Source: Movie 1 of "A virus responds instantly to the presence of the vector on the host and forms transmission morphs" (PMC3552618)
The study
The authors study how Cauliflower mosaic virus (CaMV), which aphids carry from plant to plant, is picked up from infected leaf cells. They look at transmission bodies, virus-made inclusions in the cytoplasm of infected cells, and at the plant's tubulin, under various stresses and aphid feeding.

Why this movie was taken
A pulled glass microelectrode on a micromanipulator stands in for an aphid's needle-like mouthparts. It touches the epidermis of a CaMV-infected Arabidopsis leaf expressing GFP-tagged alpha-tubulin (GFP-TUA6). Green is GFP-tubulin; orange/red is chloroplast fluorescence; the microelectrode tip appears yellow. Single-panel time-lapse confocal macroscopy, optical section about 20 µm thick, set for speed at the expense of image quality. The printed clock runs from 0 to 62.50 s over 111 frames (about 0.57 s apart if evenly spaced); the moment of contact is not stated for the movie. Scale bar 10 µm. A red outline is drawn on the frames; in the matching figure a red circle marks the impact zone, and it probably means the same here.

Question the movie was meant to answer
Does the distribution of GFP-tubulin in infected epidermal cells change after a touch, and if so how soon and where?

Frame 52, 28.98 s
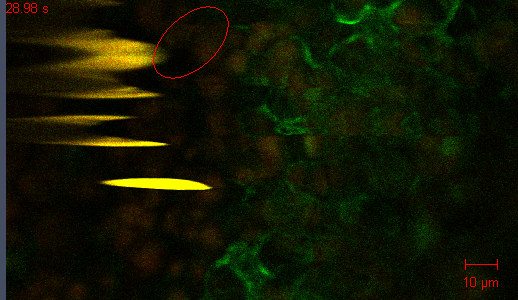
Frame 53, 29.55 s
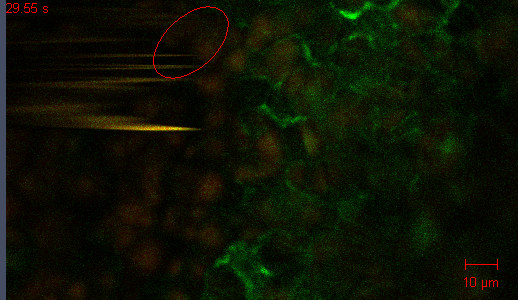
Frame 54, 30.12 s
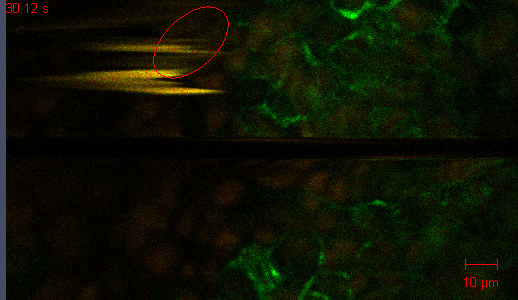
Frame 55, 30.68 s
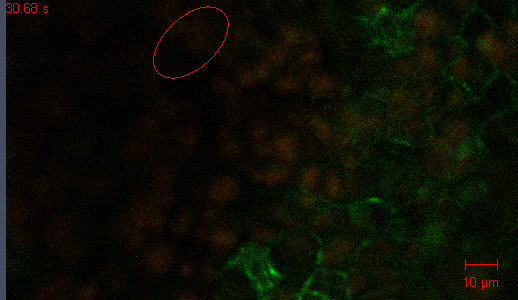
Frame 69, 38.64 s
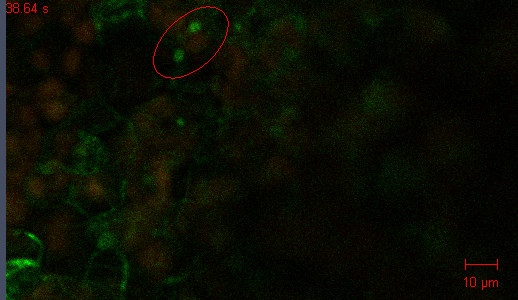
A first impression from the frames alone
Two compact tubulin-rich bodies appear and keep brightening after the view has refocused. Seen: no round GFP-tubulin body lies in the visible part of the outline before the touch. Two bodies about 3 µm across are faint at 34.09 s, plain at 34.66 s and about 70% brighter by 38.64 s (my earlier estimate), with little change of position. The plastid beside them does not brighten, and strong margins elsewhere level off within about a second. Inference: a refocus explains their sudden visibility but explains the continued gain less well, so transmission bodies may be recruiting tubulin. Known from other work: in touched Arabidopsis cotyledons GFP-tubulin gathers after about 3 minutes and as a diffuse cloud (PMC2435237), so seconds-scale compact filling would be a different response, perhaps made by the virus.

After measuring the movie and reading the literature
Bright tubulin bodies appear as focus returns
After a needle touches a virus-infected leaf, two bright tubulin bodies appear within about six seconds, as the authors report, but in this movie they appear just as the leaf comes back into focus, so it cannot show when they filled.

Two compact GFP-tubulin bodies do appear in the outline after the touch. They are not visible at frames 55-59, faint at 34.09 s, plain at 34.66 s, and gain about 1.6-1.7 fold by frames 68-70. They are unsaturated and no frames are repeated. The reader saw correctly.

It is also what the authors report. Figure 4A is this movie, with arrows on both bodies and a third; the text puts tubulin entry from about 5 s and a plateau by about 10 s; Table 1 counts such inclusions in 24 of 51 infected and 0 of 15 healthy experiments. The finding is in print.

Does the continued brightening show filling? The deciding tests, a z-stack and a refocus of an untouched leaf, do not exist here. What is seen is that the touch moved the tissue about 12 px down and 21 px right and changed its depth. At frames 55-58 the plastids already lie where they do in the settled view (0.88) but green structure is missing, even in a cell far from the bodies (0.12). Green then returns across the view over frames 60-65, latest in some regions including the outline. The bodies appear within that return, so their onset cannot be separated from it.

The slower gain is less clear. Of 31 other structures, 4 and 3 gain as much as the upper and lower body from frames 62-63, and 6 and 4 from frames 64-65, some of them noisy. In the last stretch only 4 and 1 do. The bodies are thus in the upper tail, not unique, and a small real gain is left open. I first thought focus returned in an ordered sweep and that late changes followed position; neither held up (p 0.16 and 0.80).

Two details qualify the paper's account. Its landmark cell regains its earlier plane (0.86) but is out of focus just before the bodies appear, and the outline never regains its earlier plane (0.40). And the two bodies do not plateau: the lower peaks near 45 s and falls to 0.43, the upper rises to 1.38, cause untested.

Rapid tubulin entry remains likely as biology. Fixed wounded leaves, where refocus plays no part, show mostly filled bodies and networks; healthy and P2-deletion leaves lack inclusions; touched uninfected cotyledons respond at about 196 s with a diffuse cloud. This one movie, with two bodies and no P2 marker, cannot date the filling or exclude that it came earlier.

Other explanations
1. Touch-induced tubulin entry into transmission bodies (authors). For: 24/51 infected versus 0/15 healthy experiments; in leaves cut and fixed within about 10 s, filled bodies plus mixed networks make up most of the count, versus about a tenth in controls and somewhat more after wounding post-fixation (Figure 3), evidence not affected by refocusing; P2-deletion and healthy leaves lack the inclusions; FRAP exchange over seconds to tens of seconds; the residual late gain above. Against, in this movie: onset coincides with refocus and there is no earlier image of that plane. About 65-70% that it occurred here at some point after the touch; about 30% that it causes most of the frame 61-69 rise.
2. Already filled before the touch, merely revealed. For: outline plane differs before and after (best green match 0.40 versus 0.86 for the lower-left cell); some filled bodies exist in controls, under a tenth. Against: that same low rate makes two or three together unlikely. About 25%.
3. General plant touch response or non-viral aggregate. Against: healthy cotyledons form a diffuse cloud after 129-259 s; 0/15 healthy inclusions. About 5%.
4. Detector, bleaching or file artefact. Against: unsaturated, no repeated frames, no dimming, bodies move with tissue. Under 2%.
Rivals 1 and 2 concern when filling happened; refocusing is compatible with both.

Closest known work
PMC3552618 (opened): the same movie, bodies and interpretation. Left as new: only a check that onset coincides with refocus and that the traces do not plateau, neither a biological finding. PMC2435237 (opened): touched uninfected GFP-TUA6 cotyledons, z-series; diffuse cloud and local microtubule loss at a mean of 196 s (n=4); differs in time, shape and absence of virus. PMC6599202 (opened): restates seconds-scale activation, proposes calcium and redox signals leading tubulin into the bodies; no touch kinetics in the passages read. PMC5670102 (opened, passages): review repeating the 2013 finding. PMC8700420 (search entry only): aphid-triggered calcium in infected leaves.

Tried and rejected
Repeated frames: none. Saturation: none in the bodies. Bleaching: frame-mean green rises slightly after frame 65. Bodies before the touch at the back-shifted position: disk 21.9 versus ring 21.6 and 12.5 versus 12.2, nothing there, but the plane differs so this counts for little. My first claims of an ordered sweep from lower left to upper right and of position-dependent late drift were tested over 31 structures and not supported (p 0.16 and 0.80); withdrawn. The earlier rank (75th-80th percentile of 37 spots) is replaced by the drift-corrected, noise-filtered counts. Fixed apertures after frame 75 and one noisy wall control (19,115) were not used; tracking of the third body was lost after about frame 85.

